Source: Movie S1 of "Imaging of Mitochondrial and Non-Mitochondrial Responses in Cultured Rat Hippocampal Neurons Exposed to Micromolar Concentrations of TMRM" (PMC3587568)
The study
The authors use two-photon time-lapse imaging to follow the fluorescent dye TMRM in living cultured rat hippocampal neurons. TMRM is a positively charged, membrane-permeable dye commonly used to stain mitochondria and follow their function. The authors ask how cells behave at micromolar dye concentrations, higher than usual for cultures.

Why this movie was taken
It records the time course of fluorescence during a long exposure to 2.5 µM TMRM, applied at the start of the recording. The neurons, from embryonic day-18 rats and 12–30 days in culture, grow on a layer of glial cells and are imaged in saline, normally at room temperature. TMRM is the only dye described for this recording; it was excited at 820 nm with low laser power. The single panel is shown in a black-red-yellow-white colour scale, presumably dim to bright (no key is given). The printed clock runs from 3.1 s to 4572.1 s (about 76 min). Scale bar 20 µm.

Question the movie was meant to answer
How does TMRM fluorescence change over time during prolonged exposure, in which parts of the cells, and do neighbouring cells behave alike?

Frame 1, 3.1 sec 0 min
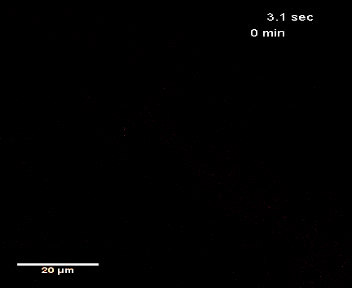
Hippocampal neurons and the glia beneath them hold two voltages in series, and TMRM reads both. Ion pumps and potassium leak keep the cytosol negative to the bath, typically by about 60-70 mV in neurons. In the mitochondria, the respiratory chain pumps protons out and makes the matrix more negative still, by roughly 140-180 mV, which drives ATP synthesis. A permeant cation crosses both membranes and concentrates about tenfold per 60 mV. At equilibrium, 2.5 µM in the bath could therefore mean tens of micromolar in the cytosol and, in principle, millimolar in the matrix. At such levels TMRM is known to self-quench, so brightness need not track voltage simply. A mitochondrion losing its potential could release dye that brightens the cytosol. Heavy loading, with light, might also harm the mitochondria. The long exposure tests how each cell copes with this load.

At 3 s the cells have accumulated almost no detectable dye. Only sparse, faint specks appear, slightly denser along a diagonal band that probably marks a cell body or process, and no mitochondria, nuclei or cell borders can be resolved. The specks could be earliest dye entry, autofluorescence or detector noise. This darkness says nothing yet about mitochondrial health; it is the baseline before loading.

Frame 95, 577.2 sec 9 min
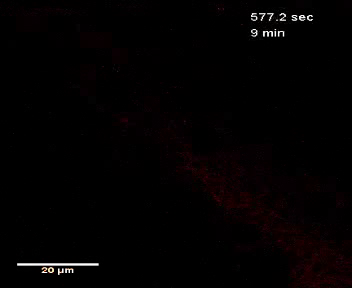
The cells are starting to accumulate TMRM, but slowly. The signal stays near baseline for the first six minutes or so, rises slightly by about 8 min, and by 9.6 min fills a faint, continuous band more than 50 µm long. The band follows the sparse specks seen at the start, so it probably is cellular, either a thick process or several neurons and glia lying together. The surroundings stay dark and may be cell-free or hold less dye.

The delay probably combines dye mixing through the bath, slow crossing of the plasma membrane at room temperature, and mitochondria that act as a large sink. A detection threshold could make a gradual rise look delayed.

No separate mitochondria stand out from the cytosol, and the compressed, dim image could hide them. The accumulation fits polarised membranes, but dye binding to membranes could contribute, and quenching cannot be judged yet.

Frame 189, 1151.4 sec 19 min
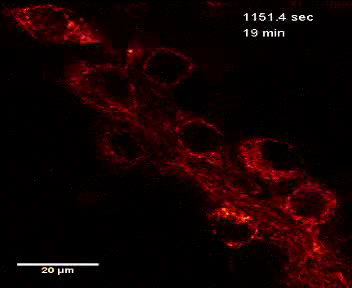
The neurons are now concentrating TMRM where their mitochondria lie. About eight cell bodies have emerged, each with a dark nucleus inside a granular cytoplasmic rim. Because nuclei lack mitochondria and share the cytosol's potential, their darkness implies that most detected dye is in polarised mitochondria, although single organelles are rarely resolved.

Loading is staggered. The fibrous band between the somata, probably neurites with some glia, brightens first; most somatic rims become clear only at about 14-16 min. Thin processes have more membrane per volume, so they probably fill sooner. From about 15-16 min the band levels off, changing by only a few per cent up to 19 min, while several somata keep brightening. The band may be near equilibrium with the bath, or early self-quenching may mask further uptake.

Neighbours differ: one cell has a bright perinuclear cap, others only thin rims, perhaps reflecting mitochondrial content or optical plane. The earlier band was therefore a multicellular strand, and some dark areas beside it were cells not yet loaded.

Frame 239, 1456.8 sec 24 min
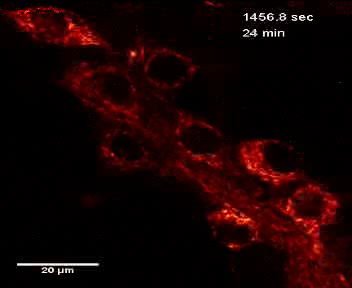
All the neuronal somata keep loading dye while the neurites between them have stopped gaining, so the two compartments are now diverging. Over these five minutes the crescent-shaped perinuclear cytoplasm of one neuron and the rim of its round neighbour brighten by more than a third. The tapered cell at the far end of the strand gains almost as much, and the bright-capped cell and most thin-rimmed cells gain about a fifth. The neurons thus differ more in how much dye they hold than in whether they are still loading. Their nuclei stay dark, which fits mitochondria that still hold their potential and take up TMRM.

The neurite band keeps nearly the same average signal, within about 5%. It looks smoother, but compression softens grain in somata and neurites alike, so this is not evidence of dye loss. Neurite mitochondria filled first and may already be near equilibrium with the bath, or self-quenching may hide further uptake. No cell shows the cytosolic and nuclear brightening expected from abrupt release.

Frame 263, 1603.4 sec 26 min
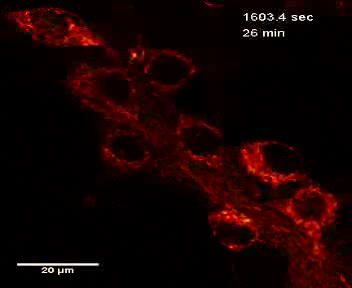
The neurons stop brightening over these two and a half minutes, and the well-loaded cells and the neurites dip together by about 5-15%. Much of the drop in the bright-capped cell comes within about a minute near 25 min, and the crescent neuron, its round neighbour, the tapered cell and the strand decline over the same period. Separate cells would be unlikely to lose dye in step like this, so a small change in excitation, detection or focal plane is a better explanation than mitochondria letting go of TMRM. The thin-rimmed cells show no clear change, though compression may delay it in such dim cells.

This shared dip makes it hard to say exactly when somatic loading ended. Dye entry may now balance its loss, or matrix TMRM may be dense enough that self-quenching offsets further accumulation; brightness alone cannot separate these. The nuclei stay dark and the rims keep their granular pattern, so there is still no sign of large-scale mitochondrial dye release.

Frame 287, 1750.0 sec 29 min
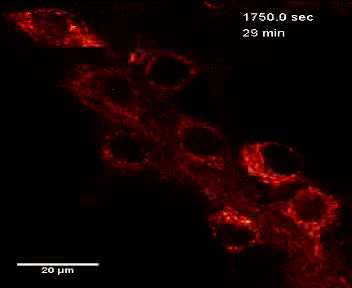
The brightest somata hold their level, and the cells still differ from their neighbours. The crescent neuron, its round neighbour, the bright-capped cell and the tapered cell keep nearly the same granular perinuclear signal over these two and a half minutes. The thin-rimmed neurons and the neurites end about 5-20% dimmer. Much of that drop appears in one step when the picture sharpens at the start of the interval, so it is probably the same field-wide dip reaching the dim cells late through compression, rather than selective dye loss.

The crescent neuron's nucleus stays black, which argues against large-scale mitochondrial dye release there. Its round neighbour has a faintly hazy nucleus. That could be a little dye in the cytosol and nucleus, or out-of-focus cytoplasm; it is too weak to call depolarisation.

Self-quenching still complicates the comparison between neighbours: the dimmer cells could be more heavily loaded rather than less, so rim brightness is not a safe ranking of mitochondrial potential.

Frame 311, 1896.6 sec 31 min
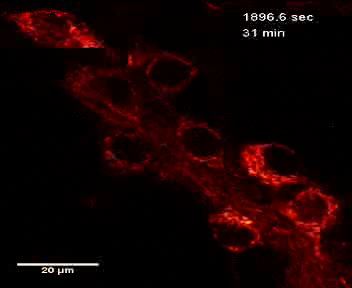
The neurons and neurites regain most or all of the signal they had lost together since about 25 min. Over these two and a half minutes the crescent neuron, its round neighbour, the bright-capped cell and the tapered cell each brighten by roughly a tenth. Most thin-rimmed neurons and the strand gain about as much or more, part of it in one step when the picture sharpens. A dip and recovery shared by separate cells fits a change in illumination or focus better than dye leaving and re-entering every cell at once. The crescent neuron ends somewhat brighter than before the dip, so it may still be adding dye slowly.

The nuclei of most cells remain dark, and the faint haze in the crescent neuron's round neighbour rises only about in step with its cytoplasm. This argues against progressive, large-scale dye release so far. Balanced uptake and loss, or continued accumulation masked by self-quenching, could each hold the cells near this level. The lasting differences between neighbours suggest that each cell has settled at its own level, though focal plane may contribute.

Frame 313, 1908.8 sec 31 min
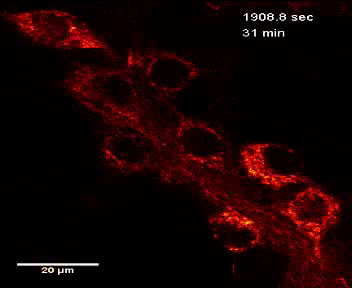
The neurons show no clear change in dye handling over these 12 seconds. The somata across the strand look sharper and more granular together, which points to a refresh of the compressed image rather than a burst of TMRM uptake. Uptake took many minutes to develop, so a real jump this fast and this synchronous would be unlikely.

The sharper view does support mitochondrial loading. The perinuclear cytoplasm of the crescent neuron and of the bright-capped cell is densely speckled beside dark nuclei, as expected from crowded, still-polarised mitochondria. The crescent neuron's round neighbour has a similar granular signal extending into a tapering process, probably a proximal dendrite. Its nuclear region keeps a weak, patchy haze that has not clearly grown, so cytoplasm above or below the nucleus remains as plausible as slight dye release.

The neurites also look finely grained, as expected if mitochondria are spread along them.

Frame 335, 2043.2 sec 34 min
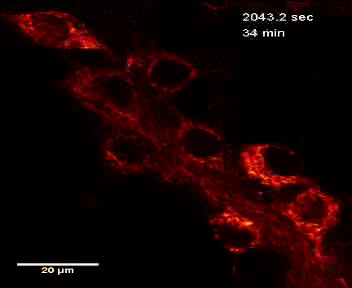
The neurons remain on their plateau: over these two minutes no soma shows clear net uptake or loss of TMRM, and no cell shows an abrupt release. The crescent neuron and the bright-capped cell keep dye packed in the perinuclear cytoplasm beside dark nuclei, so their mitochondria probably still hold much of their potential. The grain softens gradually across all cells alike, which fits compression better than mitochondria swelling or fusing.

The crescent neuron's round neighbour has a smoother nuclear haze but not a clearly brighter one. The tapered cell at the far end of the strand shows similar haze inside its rim, so this feature is not unique to one neuron, as earlier notes implied. Both cells could have cytoplasm above or below the nucleus in the optical section, or slightly more free dye in the cytosol. A leak large enough to matter should make nucleus and cytosol brighten together, and that has not happened. Self-quenching could still hide continued loading or a small loss of potential.

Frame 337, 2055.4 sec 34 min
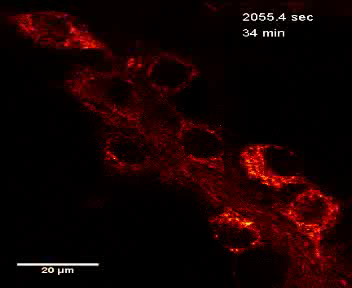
The neurons show no real change in dye handling over these 12 seconds. The somata sharpen and regain their grain together, as they did at 1908.8 s, which again fits an image refresh rather than sudden uptake or mitochondrial fragmentation.

The refreshed view still supports dye held in polarised mitochondria. The crescent neuron and the bright-capped cell keep dense, speckled perinuclear cytoplasm beside black nuclei, and the thin-rimmed neurons keep their weak rims. A few bright granules next to one thin-rimmed soma are probably mitochondria clustered in a neurite or an adjacent process.

The nuclear regions of the crescent neuron's round neighbour and of the tapered cell now look darker and patchier than at 2043.2 s. The smooth haze described there was therefore probably partly compression, which weakens it as a hint of free dye in the cytosol. Some signal remains, and cytoplasm above or below the nucleus could explain it. A slow leak or self-quenching cannot be judged over so short an interval.

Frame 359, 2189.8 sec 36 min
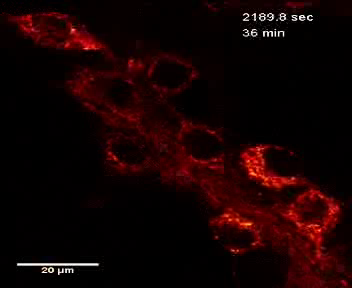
The neurons hold their TMRM plateau for another two minutes, with no clear net uptake and no abrupt release in any soma. The crescent neuron and the bright-capped cell keep dye concentrated in perinuclear cytoplasm beside dark nuclei. The thin-rimmed neurons stay weak, so the differences between neighbours persist. The grain softens across the strand as it did before 2043.2 s, so it is probably compression again rather than a change in mitochondrial shape.

The brightest somata have now stayed near this level for about five minutes, since the shared recovery by 31 min, under continued dye and repeated two-photon scanning. Neither has yet caused a visible collapse of mitochondrial potential, since large-scale release should brighten cytosol and nucleus together. Steadiness does not prove the mitochondria are unharmed: bath dye could replace bleached molecules, and self-quenching could hide slow loading or a modest loss of potential.

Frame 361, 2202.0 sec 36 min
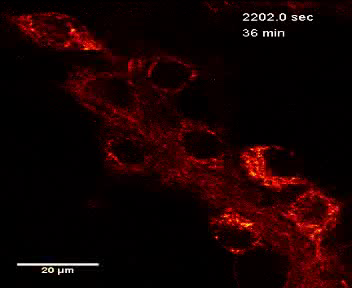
The neuronal somata show no real change in TMRM handling, but the neurites between them appear to be gaining dye slowly. Somata and neurites sharpen together in these 12 seconds, as at 1908.8 and 2055.4 s, so the step itself is an image refresh. Compared with the previous sharp view at 2055.4 s, however, the strand is about 10-20% brighter while the crescent neuron, its round neighbour, the bright-capped cell and the tapered cell differ by only a few per cent. Continued uptake, or slight dequenching, could explain this; a small focus change could also contribute.

The sharper view still places the dye in polarised mitochondria. The crescent neuron and the bright-capped cell keep speckled perinuclear cytoplasm against dark nuclei, and the crescent neuron's round neighbour carries its signal on into a narrow process, probably a proximal dendrite with its own mitochondria. In the tapered cell, the signal over the nuclear region is patchy and strand-like rather than even. Dye free in the nucleus should look diffuse, so mitochondria-containing cytoplasm above or below the nucleus is the likelier source. The thin-rimmed neurons remain weak, so each cell still sits at its own level, with self-quenching unresolved.

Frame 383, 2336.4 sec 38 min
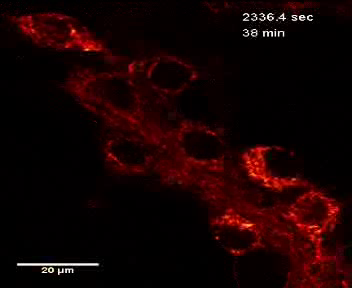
The neurons stay on their TMRM plateau for another two minutes, and no cell releases its dye abruptly. The crescent neuron and the bright-capped cell look marginally less brilliant, but the grain softens across the whole strand as it has after each image refresh, so a real loss of dye cannot be claimed. Their nuclei remain dark, as expected while the mitochondria hold most of the dye.

The crescent neuron's round neighbour keeps its ring of cytoplasmic signal, and its probable proximal dendrite stands out a little more from the neurites around it. Mitochondria there seem to hold dye about as well as those in the soma, although compression may sharpen the contrast. The haze over its nucleus has not grown, which again argues against progressive leak into the cytosol. Quenching could still hide slow loading or a modest fall in potential.

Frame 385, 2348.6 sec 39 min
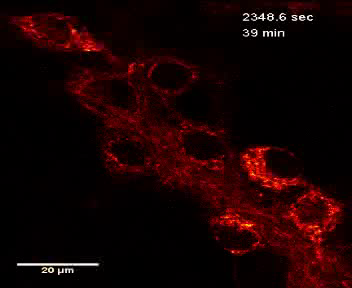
The somata show no real change in TMRM handling over these 12 seconds. Grain returns to somata and neurites together, as at the earlier image refreshes, and the crescent neuron and the bright-capped cell look about as brilliant as before. Their slight dimming at 2336.4 s was therefore probably compression rather than dye loss. The neurites among the thin-rimmed cells, compared with the sharp view at 36 min, are about a tenth brighter, so the slow gain in that part of the strand continues while the somata hold steady.

The crescent neuron now shows a thin, faint rim around the far side of its dark nucleus. This suggests a soma whose mitochondria are packed mostly on one side, with only a sliver of cytoplasm opposite, rather than a cell that has lost dye there. Its round neighbour keeps a granular ring, but its probable proximal dendrite blends back into the surrounding neurites, so the extra contrast I noted at 2336.4 s should not be read as mitochondria there holding dye better. No nucleus brightens, so there is still no sign of large-scale release, and self-quenching remains unresolved.

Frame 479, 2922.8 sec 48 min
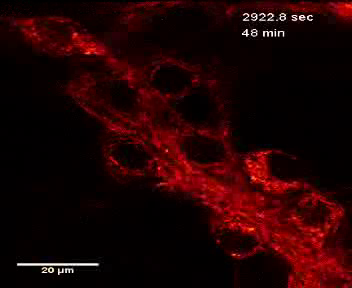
The neurites and any glia among them take up the slow gain seen since the mid-30s and turn it into a clear rise, while the strongly loaded somata hold or dim slightly. The rise steepens from about 40-41 min, and by 48 min the middle and lower strand is nearly twice as bright as at 39 min. Another process or cell emerges beyond the strand. The crescent neuron's round neighbour and the bright-capped cell lose about a tenth of their signal and the crescent neuron rather less, so the strand now matches the somata it used to trail.

The bright-capped and thin-rimmed cells keep dark nuclei, so dye has not flooded their somata. In the band, mitochondria may be taking up more dye, or partly depolarising so that self-quenched TMRM spreads into the cytosol and fluoresces more. The second would suit heavy loading, but the band remains fibrous and free dye cannot be separated from mitochondrial dye here. Focus change could contribute: the field drifts slowly and the round neighbour's ring becomes distorted and merges with neurites. It does not easily explain a doubling confined to the strand.

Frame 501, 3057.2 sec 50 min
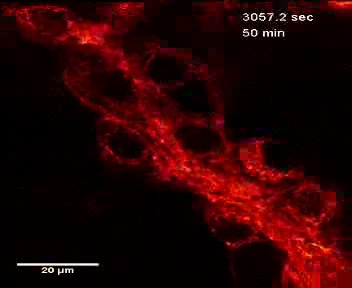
The neurites, and any glia among them, keep gaining TMRM signal, extending the rise that steepened at about 40-41 min. The strand brightens gradually by a further quarter or so in about two minutes, and thin bright threads stand out within it. Such threads could be elongated mitochondria along neurites or glial processes. Their persistence shows that dye is not just spreading evenly through the cytosol, though it does not separate further uptake from partial dequenching in mitochondria losing some potential.

The somata stay steady through most of this time. Then, within the last 12 s, the whole field jumps by about 3 µm, undoing a slow drift of about the same size, as if the view had been re-centred. The crescent neuron loses about 8% in the same step, the bright-capped cell less. A position or focus change with coarse compression explains that better than sudden dye loss; their nuclei stay dark. The band's rise began before the shift, so movement alone cannot account for it.

Just before the shift the crescent neuron was still slightly dimmer, and its round neighbour and the bright-capped cell roughly a tenth dimmer, than at 39 min. Part of their dimming therefore seems real, though focus drift could share in it.

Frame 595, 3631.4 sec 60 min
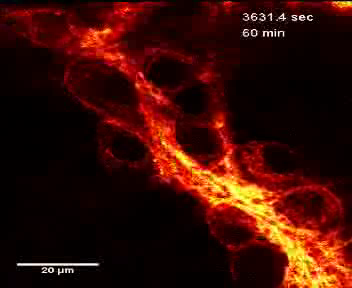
The neurites, or glial processes bundled with them, gain TMRM signal strongly while the grain of the most heavily loaded somata dissolves, so the strand now far outshines them. The rise is strongest first in a bright patch midway along the strand at 52-54 min, then extends both ways until the lower strand is nearly continuously bright by 60 min, about twice its level at 50 min. The crescent neuron loses nearly a fifth of its perinuclear signal and much of its speckling. The bright-capped cell, just below the strand, loses its grains without losing average brightness, so its dye may be spreading out rather than leaving. The round neighbour and the tapered cell keep roughly their average signal.

Opposite changes in adjacent structures argue against a general gain in detection, though focus drift may contribute. The strand could be taking up more dye, or its mitochondria could be partly depolarising, freeing self-quenched TMRM into the cytosol; its merging threads mildly favour the latter. In the crescent neuron, mitochondria may have lost dye that then left the cell, or quenched further. Most nuclei stay dark. The bright-capped cell's interior gains a diffuse haze from about 51-55 min, but a dark round area beneath it brightens as much, so stray light from the strand could produce it. Neighbours still differ.

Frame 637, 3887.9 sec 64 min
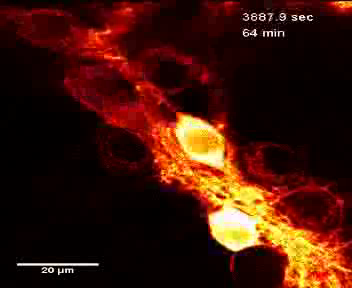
Two neurons suddenly flood with TMRM fluorescence, one after the other, the first abrupt, cell-wide events in the recording. The bright-capped cell below the strand goes first. Its interior grows hazier through the last half minute, faster than the dark area beside it, and by 3863.5 s dye fills the whole soma. The thin-rimmed neuron against the middle of the strand follows 12-24 s later. They become the brightest cells in the field, with signal in cytoplasm and nucleus and the nuclear region somewhat dimmer.

This fits collapse of mitochondrial potential, perhaps through permeability transition: concentrated, self-quenched dye escapes into the cytosol, dilutes and fluoresces more strongly. Illuminated TMRM is known to trigger such openings in muscle cells [PMC4244163]. A still-polarised plasma membrane could hold the freed dye there briefly. Membrane rupture with dye binding inside is an alternative, but focus drift is not.

Both somata were dim beforehand, so much of their dye was probably hidden by quenching. Most neighbours keep dark nuclei, so cells do not release together, though the large oval soma by the upper strand gains a weak diffuse haze. The lower strand stays bright and granular.

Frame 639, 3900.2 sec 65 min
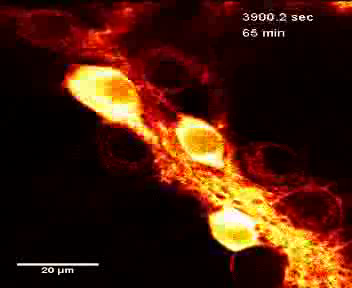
A third neuron, the large oval soma beside the upper strand, now floods with TMRM fluorescence within 12 s. Dye fills its cytoplasm and the tapering process that joins the strand, probably a proximal dendrite, while the eccentric nuclear region also brightens but less. Such a fast, cell-wide jump fits near-synchronous mitochondrial depolarisation, with quenched dye escaping, diluting and diffusing through the cell. Calcium or reactive oxygen species could synchronise the mitochondria, but neither is measured here.

This soma was weakly hazy one frame earlier, as the bright-capped neuron was for about half a minute before it flooded, so a fast-growing diffuse haze may mark early leak.

The rounded neuron beside it keeps a thin rim and dark nucleus, and other neighbours are likewise unchanged, so release is still cell by cell rather than shared by all touching cells. The three floods so far, however, run in order along the strand toward its upper end, so a signal passing between some cells is possible. The first two flooded neurons stay bright, suggesting their plasma membranes still retain dye, although dye bound inside a damaged cell could look similar.

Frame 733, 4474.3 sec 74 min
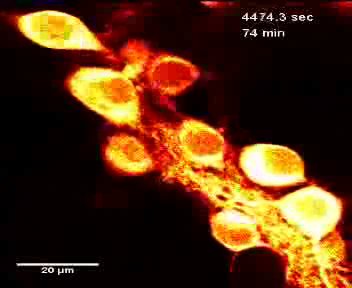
Five more neurons flood with TMRM, so all eight clearly resolved somata have now done so. The upper soma across from the large oval cell floods by 3925 s, and the tapered soma at the upper end between 3986 and 4010 s. The thin-rimmed cell beneath the oval one follows at 4059-4071 s. The crescent neuron's round neighbour starts at 4193 s, and the crescent neuron floods by 4267 s. The first five cells went in order up the strand within two and a half minutes, which hints at a shared trigger; three neighbours waited minutes longer, so each cell also seems to have its own threshold.

Release can travel through a cell. In the tapered soma, signal first lights the outer tip and the process at its other end, then fills the cell body within 24 s. The round neighbour brightens from its outer edge within 12 s, then fills with its dendrite. A spreading mitochondrial depolarisation fits this.

The last two cells were nearly dark beforehand yet become among the brightest, supporting hidden, quenched mitochondrial dye.

After each jump, cells dim over minutes, often more in the nucleus, probably as freed TMRM leaves across the plasma membrane, which takes minutes in other cells too [PMC4942067]; bleaching may contribute. The oval soma's process into the strand fades, while from about 68 min a small bleb-like swelling appears between it and the upper soma, perhaps reflecting injury. The strand stays fibrous.

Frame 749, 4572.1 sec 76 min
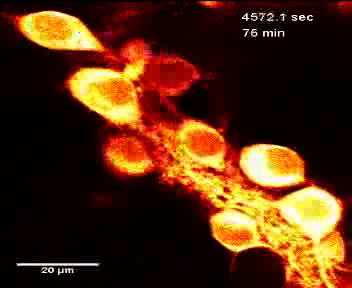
The neurons are in the aftermath of their TMRM flood: no new cell-wide jump occurs, and dye drains from some somata much faster than others. The upper soma across from the large oval cell loses most, its rim and nuclear region dimming together over about 100 s. The thin-rimmed cell beneath the oval one also ends dimmer, though compression makes its decline uneven. The oval soma keeps its signal and the tapered soma loses only about a tenth, though they flooded at about the same time, so time since flooding alone does not set the loss. Bleaching alone fits poorly too, since all share the scan. Cells probably differ in plasma-membrane potential or leakiness, or in bound dye; focus could contribute.

The two latest to flood remain among the brightest, one with a dimming nuclear region. The strand stays bright and fibrous. Two dark round areas, one below the bright-capped cell and one beside the upper soma, have never flooded; they may be unloaded cells or gaps.

Over the whole exposure, dye loads, the somata plateau, the strand brightens, and somata then flood one by one. This fits self-quenched mitochondrial dye released by depolarisation, though potential and cell death were not measured independently. In companion recordings from this study, neurons flood, darken again and reflood within minutes, so flooding need not mean cell death.

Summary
Polarised plasma and mitochondrial membranes should draw TMRM from the bath into the mitochondrial matrix. Little dye appears before about 8 min. The strand of neurites, probably with glia, fills first and levels off by about 16 min; most somatic rims become clear by 14-16 min and keep gaining to about 24 min. Their dark nuclei and granular cytoplasm fit dye held in polarised mitochondria. The somata then stay near a plateau, at different levels, to about 41 min; a dip at 25-29 min shared across the field is probably optical. The strand gains slowly from the mid-30s and steeply from 40-41 min, roughly doubling by 48 min and again by 60 min, while the brightest somata lose signal or grain.

Between 64.4 and 71.1 min all eight clearly resolved somata flood one after another, in cytoplasm and nucleus, some in 12 s or less. In the tapered and round cells the signal starts at the cell's ends or edge and spreads within 12-24 s. Collapse of mitochondrial potential, releasing self-quenched dye into the cytosol, is the most economical explanation; permeability transition could be its mechanism. Some cells then dim over minutes. Companion recordings from the same study show neurons flooding, darkening and flooding again, so flooding can be reversible and membrane rupture is a less likely general explanation. Whether these eight cells recover is not seen. Neither potential nor viability was measured, and the movie has no light-only or low-dye control.

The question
The movie answers the descriptive question clearly. Fluorescence does not simply saturate: it rises, plateaus in the somata, climbs in the strand, fades in some somata, then jumps. Signal begins in the neurite strand (9 min) and in perinuclear cytoplasm with dark nuclei (19-39 min); the strand matches the bright somata by 48 min and far exceeds them by 60 min; whole somata, including nuclear regions, fill from 64 min (3887.9 and 3900.2 s, then 4474.3 s). Neighbours share this sequence but not its levels or timing: they load unequally (24 and 36 min), flood individually over about 7 min, and differ again at 76 min. The movie answers only partly why, because brightness cannot separate potential, quenching, dye amount and damage. Compression, slow drift and a 3 µm field jump at 50 min limit subtle comparisons.

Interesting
1. Neurites, or accompanying glia, brighten more than 20 min before the first somatic flood. Their mitochondria may dequench or depolarise earlier, or glia may load late. The timing is secure but the cause is not. Neuronal and glial markers with a calcium reporter, plus quench calibration by uncoupler, would help.

2. Early brightness does not predict flood order. The bright-capped cell and a thin-rimmed cell go first; the bright crescent neuron and its round neighbour go last, after becoming nearly dark. The first five floods run up the strand within two and a half minutes, hinting at a shared trigger, yet three neighbours wait minutes longer. Thresholds and hidden quenched dye probably differ between cells. I am confident of the order, less of the explanation. Varying dye and laser dose separately, with calcium imaging, permeability-transition blockers or antioxidants, would test it; light on TMRM-loaded muscle cells is known to trigger transient openings [PMC4244163].

3. Flooded somata lose dye unequally: one upper soma is dim by 76 min, while the oval and tapered cells, flooded at similar times, stay bright. Plasma-membrane potential, leakiness, binding or mitochondrial re-uptake may differ. Confidence is moderate. Patch clamp, an impermeant viability dye, dye washout and longer recording could distinguish these.

